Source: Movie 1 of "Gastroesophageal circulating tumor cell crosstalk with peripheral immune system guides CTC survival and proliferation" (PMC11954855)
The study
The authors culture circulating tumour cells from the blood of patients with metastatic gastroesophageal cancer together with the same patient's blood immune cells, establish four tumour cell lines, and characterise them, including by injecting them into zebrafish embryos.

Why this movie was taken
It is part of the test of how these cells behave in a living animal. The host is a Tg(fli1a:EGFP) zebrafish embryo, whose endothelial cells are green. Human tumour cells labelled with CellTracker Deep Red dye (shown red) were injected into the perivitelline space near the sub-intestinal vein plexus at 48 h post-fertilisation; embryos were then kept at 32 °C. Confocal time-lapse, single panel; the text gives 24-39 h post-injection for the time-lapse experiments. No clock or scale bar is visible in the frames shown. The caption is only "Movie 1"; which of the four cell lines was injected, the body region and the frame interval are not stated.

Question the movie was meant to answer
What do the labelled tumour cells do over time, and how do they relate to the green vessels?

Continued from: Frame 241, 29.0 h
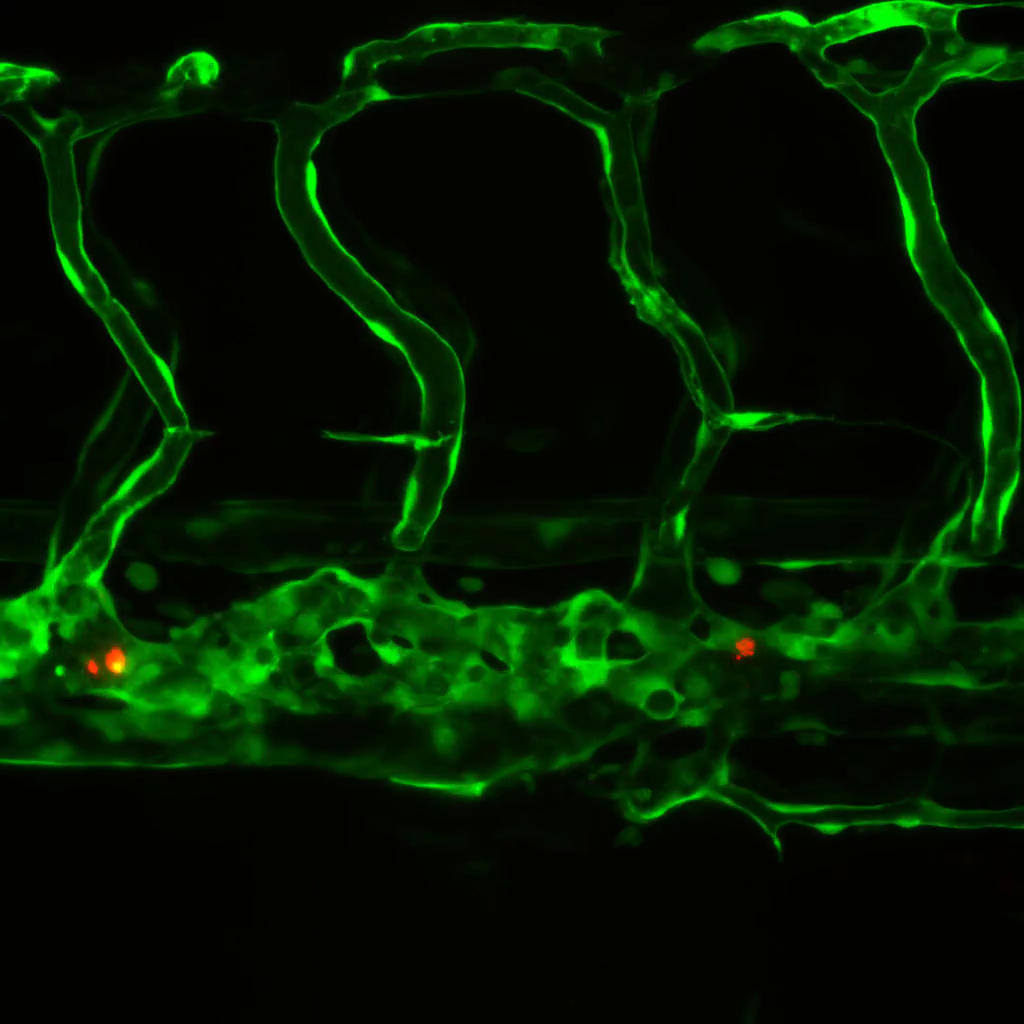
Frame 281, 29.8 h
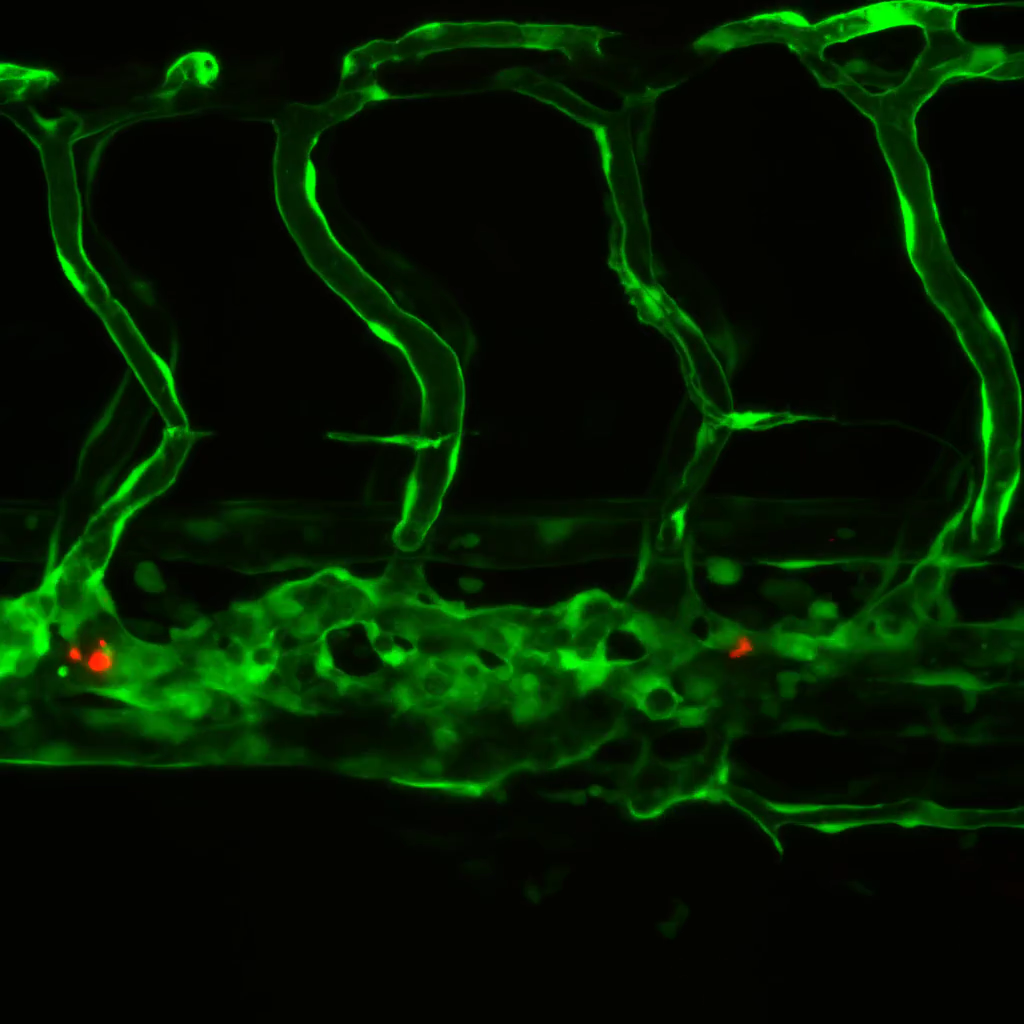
The main dye-labelled body reverses again and, with its small neighbour, steps away from the farther clump by about 0.4 of an intersegmental vessel's width, while the nearby vessels hold still. Nearly all of this happens between two successive images about 25 min apart, with little further shift in the next, so the system is sampled too coarsely to tell steady creeping from stop-and-go crawling. A thin dye-positive strand reaches from the main body toward its neighbour after the step, then gives way to a dorsal knob. This strengthens the case for one motile cell holding both pieces, but tumour cell and macrophage remain possible.

The overlapping EGFP moves with the body and fades, uncovering no bright patch behind. That weakens the earlier reading of a stationary patch: the EGFP may be attached to or inside the carrier, and its loss could reflect a depth change or degradation.

The farther clump turns irregular almost in place, and the lost speck does not return. EGFP-positive cells keep moving through the fin, while the endothelium does not remodel.

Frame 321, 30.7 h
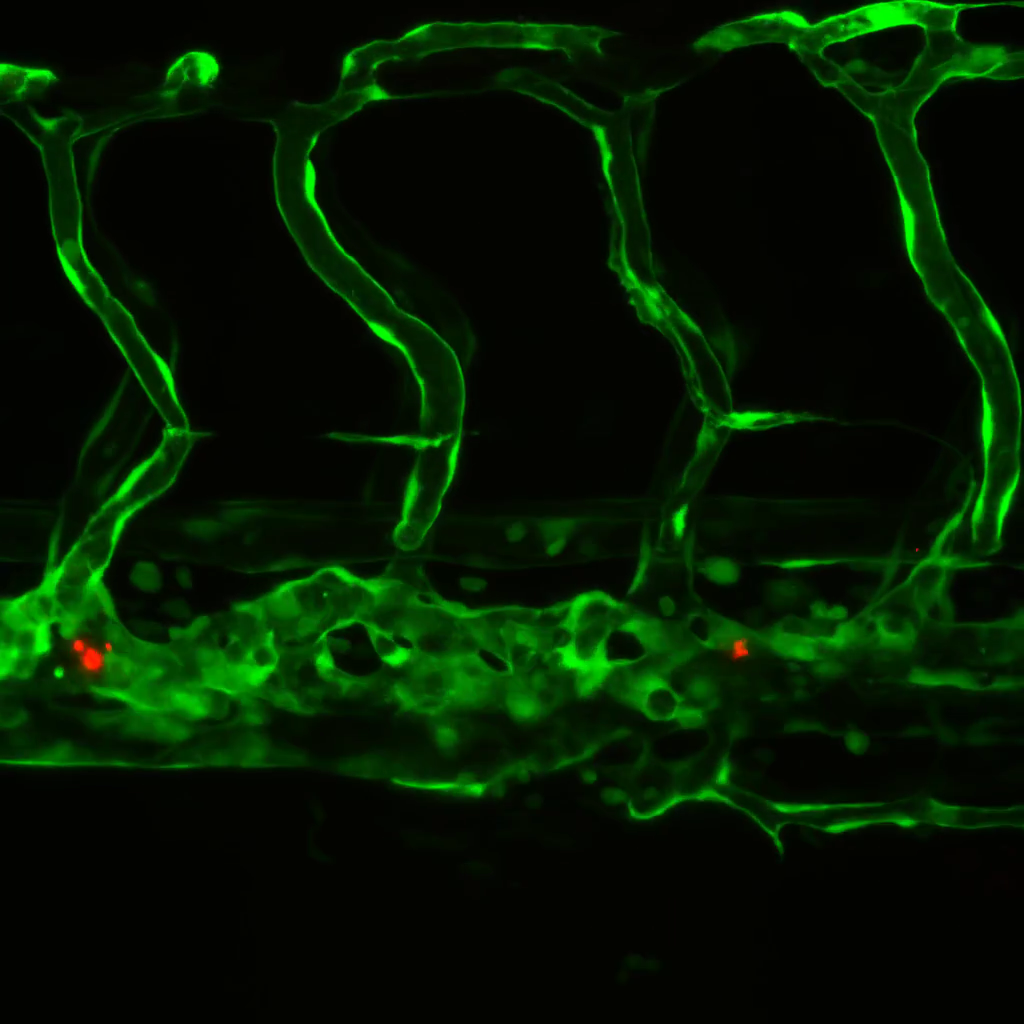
The dye-labelled material stays within the plexus, and rearrangement now outweighs travel. The main body creeps about a quarter of an intersegmental vessel's width toward its small neighbour, which moves slightly dorsally and closer. Its dorsal knob has become a small separate piece. Their changed spacing fits dye packets shifting within one carrier, but not a rigid pair. The farther clump breaks into several grains, then compacts almost in place. Dye-filled vesicles in a macrophage would look like this; so could a blebbing or fragmenting tumour cell.

Tiny dye points lie at different places within the aorta's outline, each for one image only, which favours circulating debris over anything attached to the wall. Round EGFP-positive cells appear in the aorta and around the vein, while one rounded group beneath the aorta resolves into separate cells; division is possible but unproven. The endothelium does not sprout toward the dye.

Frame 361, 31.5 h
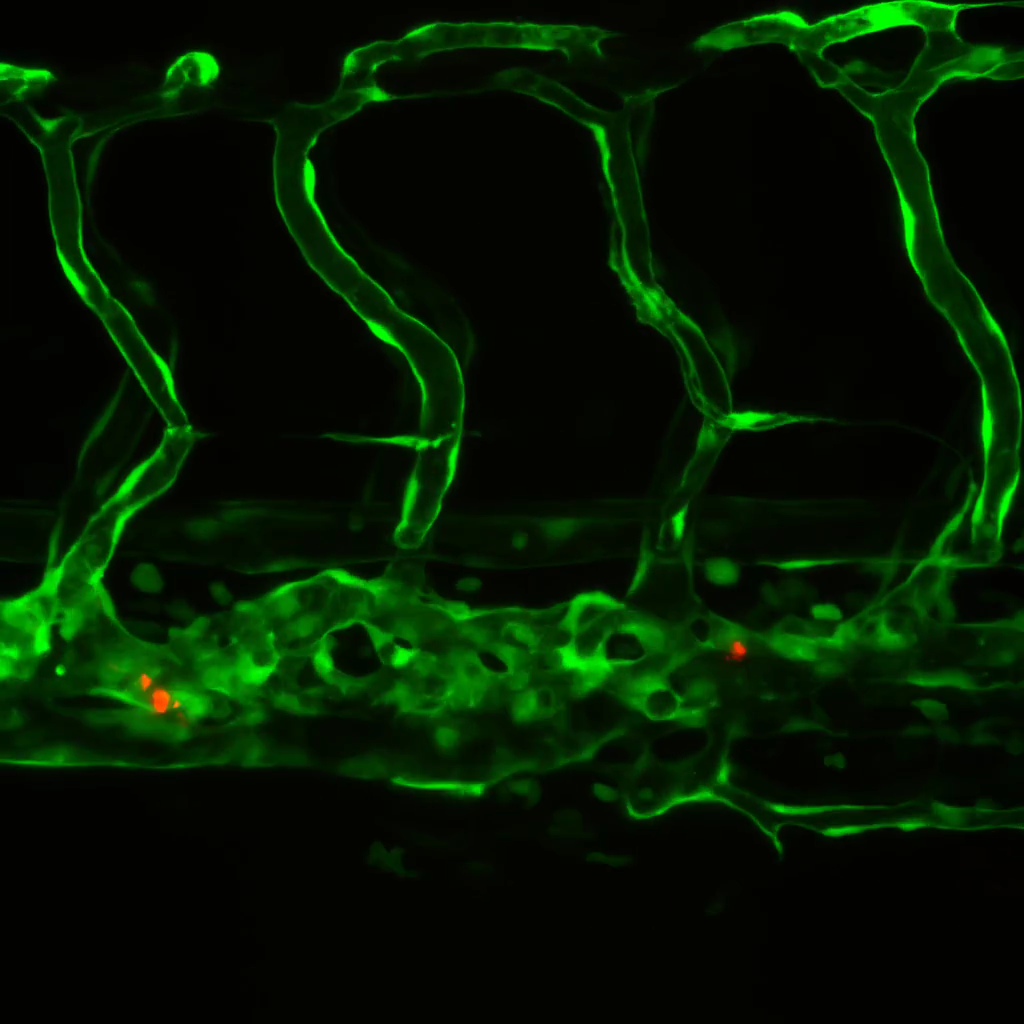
The main dye-labelled group leaves its site at the plexus's upper edge and migrates ventrally toward the farther clump. It covers about two intersegmental vessel widths, its longest move so far, most of it early in the interval, while the vessels stay still. The large piece and its two companions travel together. The trio turns and stretches along the path, and by the end faint dye haze extends at both ends. Probably one elongated crawling cell holds all three: a macrophage carrying dye packets fits well, but a motile, fragmented tumour cell remains possible.

"Lodged" was therefore too strong for this group, and with its presumed tailward bias gone, direction no longer argues against flow, although such slow, grouped travel does not suit free circulation. A tiny EGFP-positive speck stays behind, so it was not part of the carrier. New dye–EGFP overlap may only be depth stacking.

The farther clump becomes smaller and more compact in place. EGFP-positive cells pass through an intersegmental vessel, while the endothelium shows no sprouting or opening along the route.

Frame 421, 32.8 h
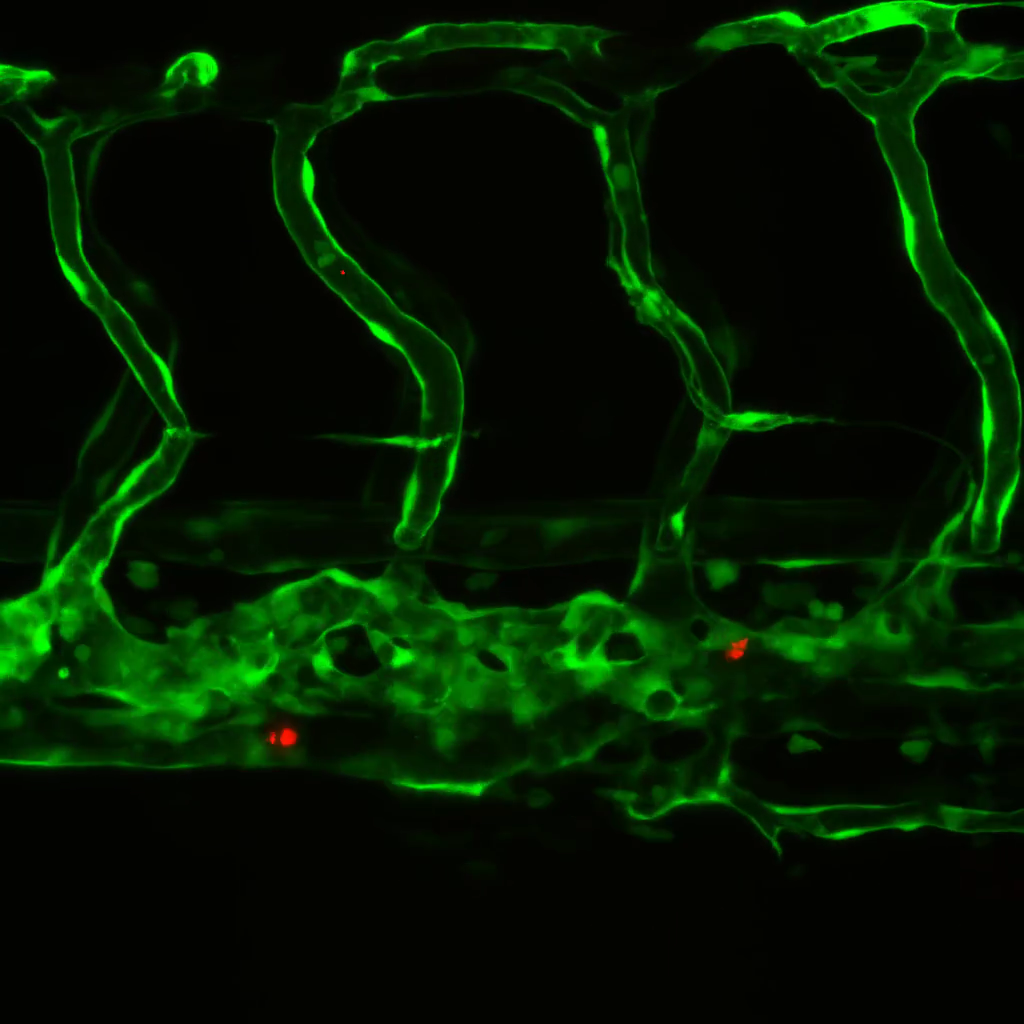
The main dye-labelled group keeps migrating ventrally and toward the farther clump. It covers roughly three intersegmental vessel widths, with larger displacement at each successive distinct position, while the endothelium holds still. Its pieces merge into one lobed body, then separate into a large piece and a smaller companion that travel together, with faint dye briefly ahead. This suits one deforming carrier, still either a macrophage or a tumour cell.

EGFP overlap fades as the group leaves the bright plexus for the darker channel above the vein's ventral wall. That supports depth stacking over EGFP inside the carrier. If it is within the venous lumen, it is probably crawling along the wall, perhaps helped by headward return flow, since free cells would be swept away; a path outside the wall remains possible.

The farther clump elongates irregularly in place. A dye point appears within an intersegmental vessel near a rounded EGFP-positive cell, again suggesting circulating debris. No vessel breach or sprouting accompanies the move.

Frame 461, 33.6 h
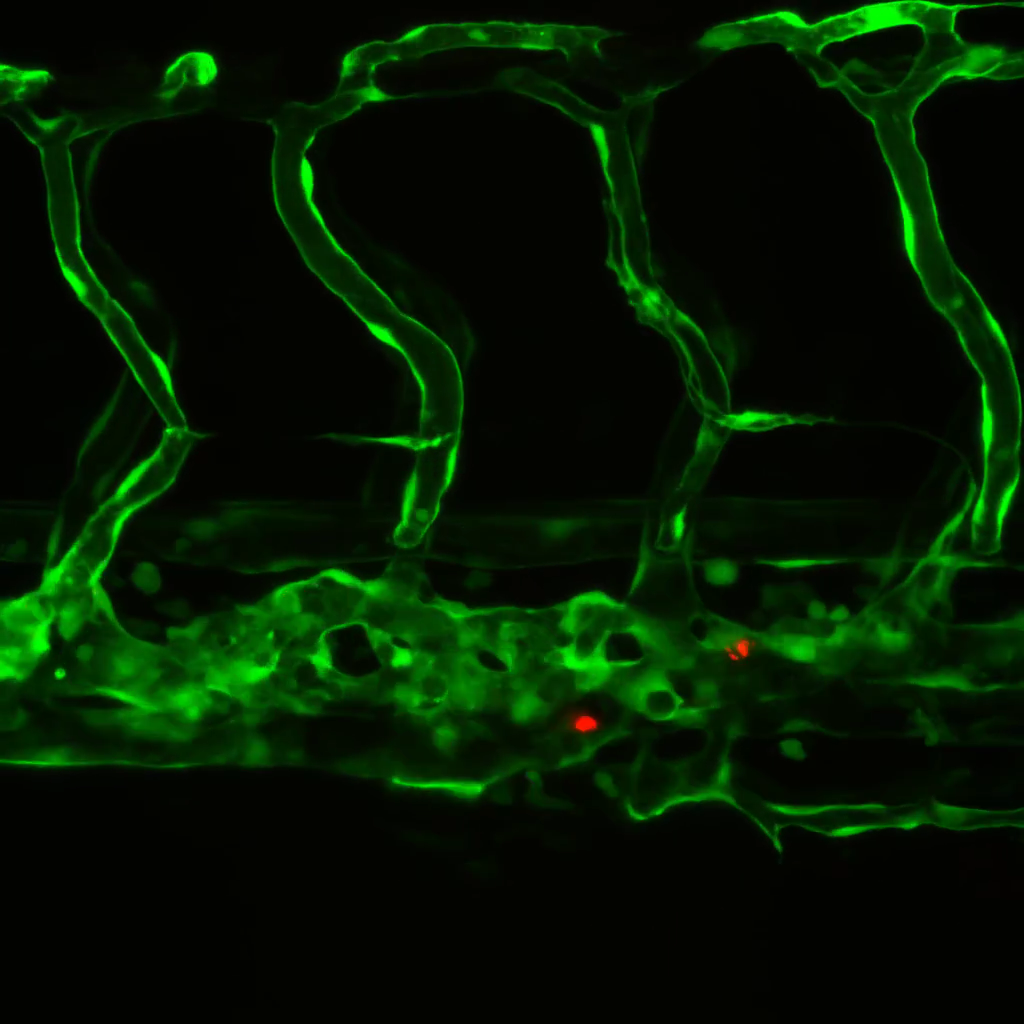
The main dye-labelled group speeds up again, probably crawling along the wall of the caudal vein. It covers about eight intersegmental vessel widths in two similar steps, first down to the ventral wall, then upward and headward as that wall rises toward the plexus. Its two pieces merge into one body with faint dye around and ahead of it, which ends compact, as one deforming carrier would.

The path follows the wall, but on which side is not resolved. In wounded zebrafish larvae most macrophages and neutrophils leaving this region crawl along the outer surface of vessels, while some roll or flow inside [PMC7604347]. The travel is with the expected venous return, so flow may push a weakly attached cell, but free blood cells would cross this distance in seconds. Both a macrophage carrying dye and a tumour cell remain possible.

Well ahead of the group, a small dark gap beside an EGFP-rimmed hole in the plexus widens before any dye reaches it. The plexus is probably reshaping there on its own; in younger embryos its tissue gaps also grow, reshape and merge [PMC10706262].

The farther clump opens into grains in place, so it is held more firmly. Several dye points appear for one image in the plexus. Like those seen earlier, they lie within vascular outlines, which favours circulating debris over noise. EGFP-positive cells come and go in the aorta, and no sprout or breach appears where the group has passed.

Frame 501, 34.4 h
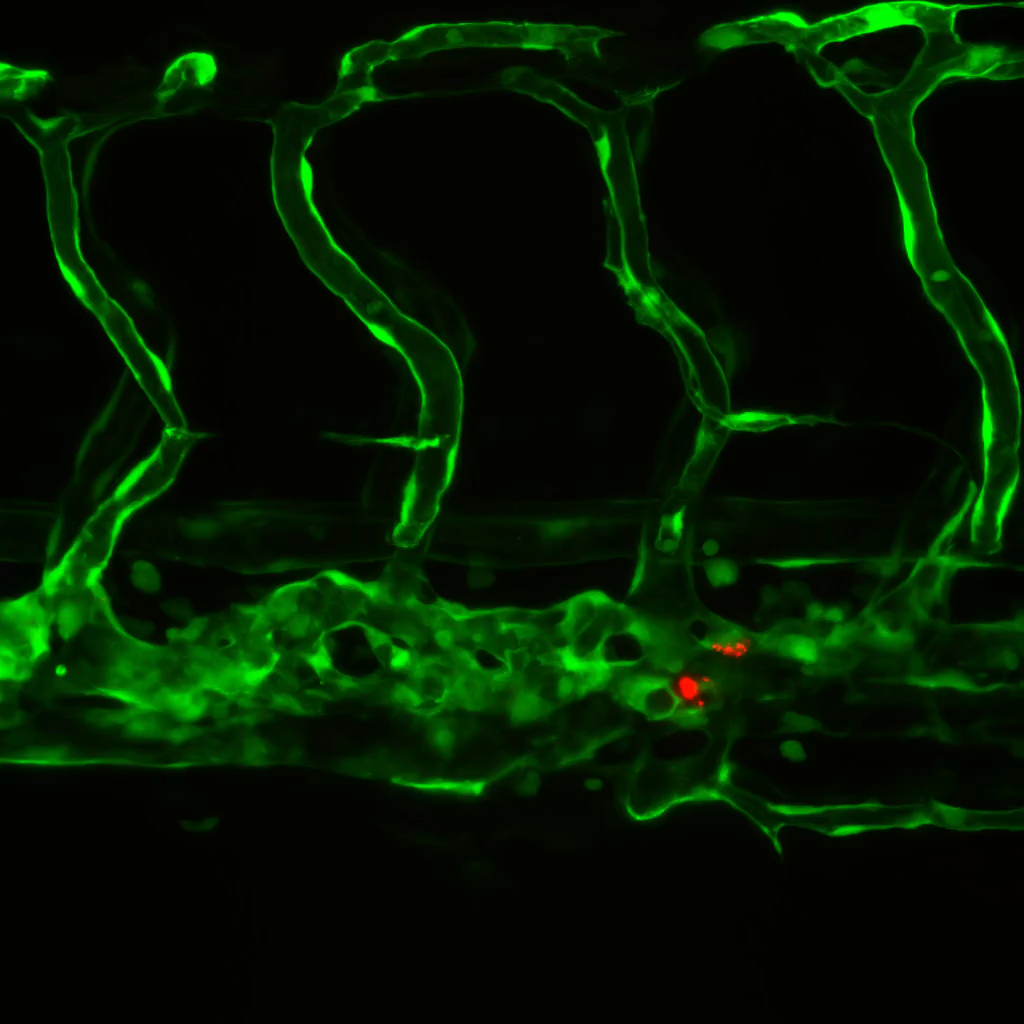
The main dye-labelled group slows and turns obliquely dorsally toward the farther clump, as a crawling or intermittently adhering carrier would. It moves about two intersegmental vessel widths, then less than one, ending little more than one width from the clump, with no contact visible.

On the way it covers a small EGFP-rimmed hole in the plexus, and the hole reappears intact once it has moved on. Such holes are usually tissue gaps between venous channels, so the group either crossed at another depth or briefly occupied the gap, and a route outside the lumen stays open. The body rounds up over the hole, then ends irregular, with small grains along its far flank, on the dark gap that had already opened beside the hole. A macrophage with dye-filled vesicles fits this well, but a blebbing tumour cell remains possible.

The farther clump spreads into a row of grains along the vein's axis, barely shifting its centre. Round EGFP-positive cells again change position in the intersegmental vessels and beneath the aorta.

Far above the dye, the intersegmental vessel dorsal to the farther clump begins to change shape: its outer wall bows outward midway along, widening a narrow channel beside the main tube. No sprout or breach appears beside the dye.

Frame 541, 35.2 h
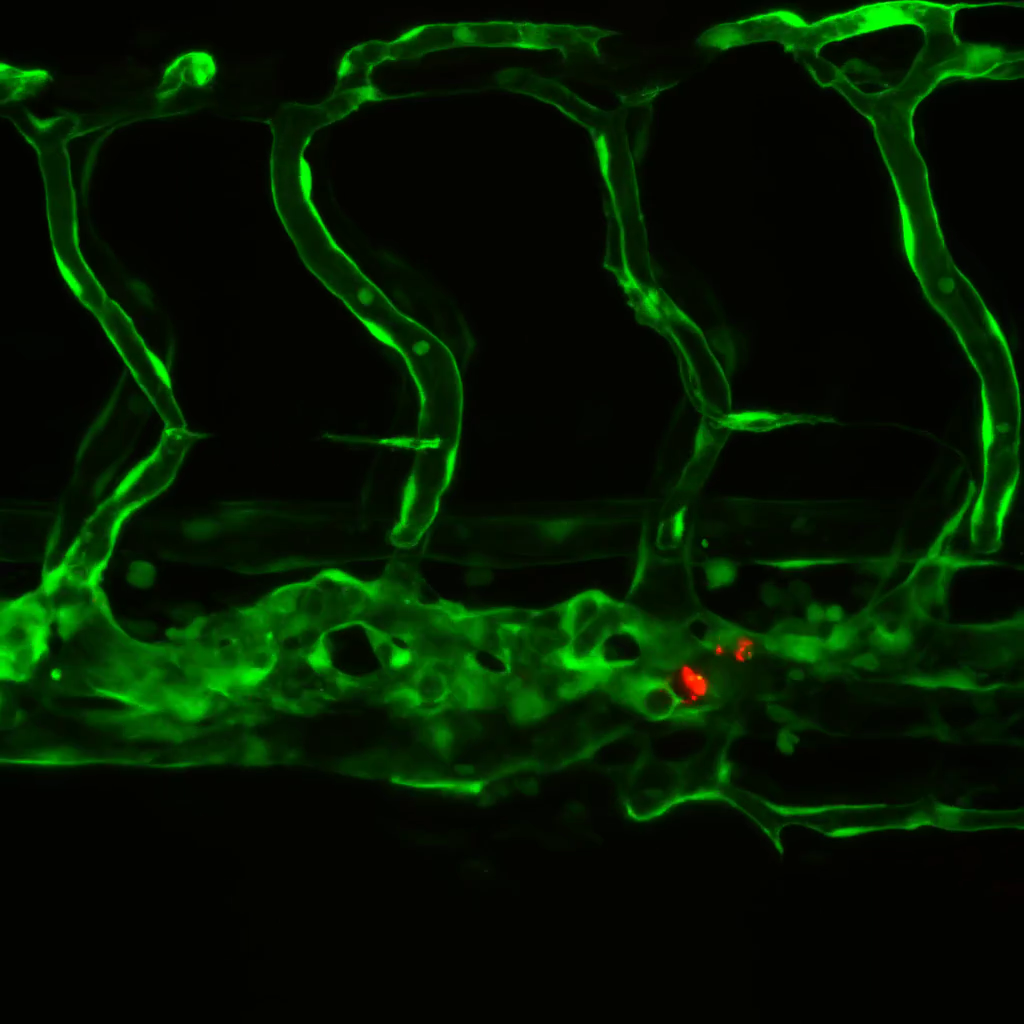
The main dye-labelled group stops travelling and rearranges beside the EGFP-rimmed hole, as a carrier that has settled would. Its flanking grains join a broader mass, which then lengthens along one side of a dark, rounded pocket, with little net movement. Part of this pocket, next to the hole's rim, was already dark before the group arrived, so it is at least partly a gap in the plexus. It becomes broader after the group enters, as dim EGFP on its far side gives way. The carrier may therefore be larger than its dye and push surrounding cells aside, or it may simply cover them. A macrophage with dye packets to one side would look like this, but so would a tumour cell resting in the gap.

The farther clump first tightens, then loosens into an irregular cluster with one grain left separate on the side facing the hole. Small dye–EGFP overlaps appear in both groups; eaten host debris is possible, but so is depth stacking. The groups do not touch.

Two round EGFP-positive cells now occupy one intersegmental vessel, consistent with continuing circulation. In the vessel dorsal to the clump, the side channel keeps widening. It is as dim inside as the neighbouring lumen and brighter than the tissue outside, so it looks like a blood space rather than a tissue gap. The endothelium beside the dye does not visibly sprout.

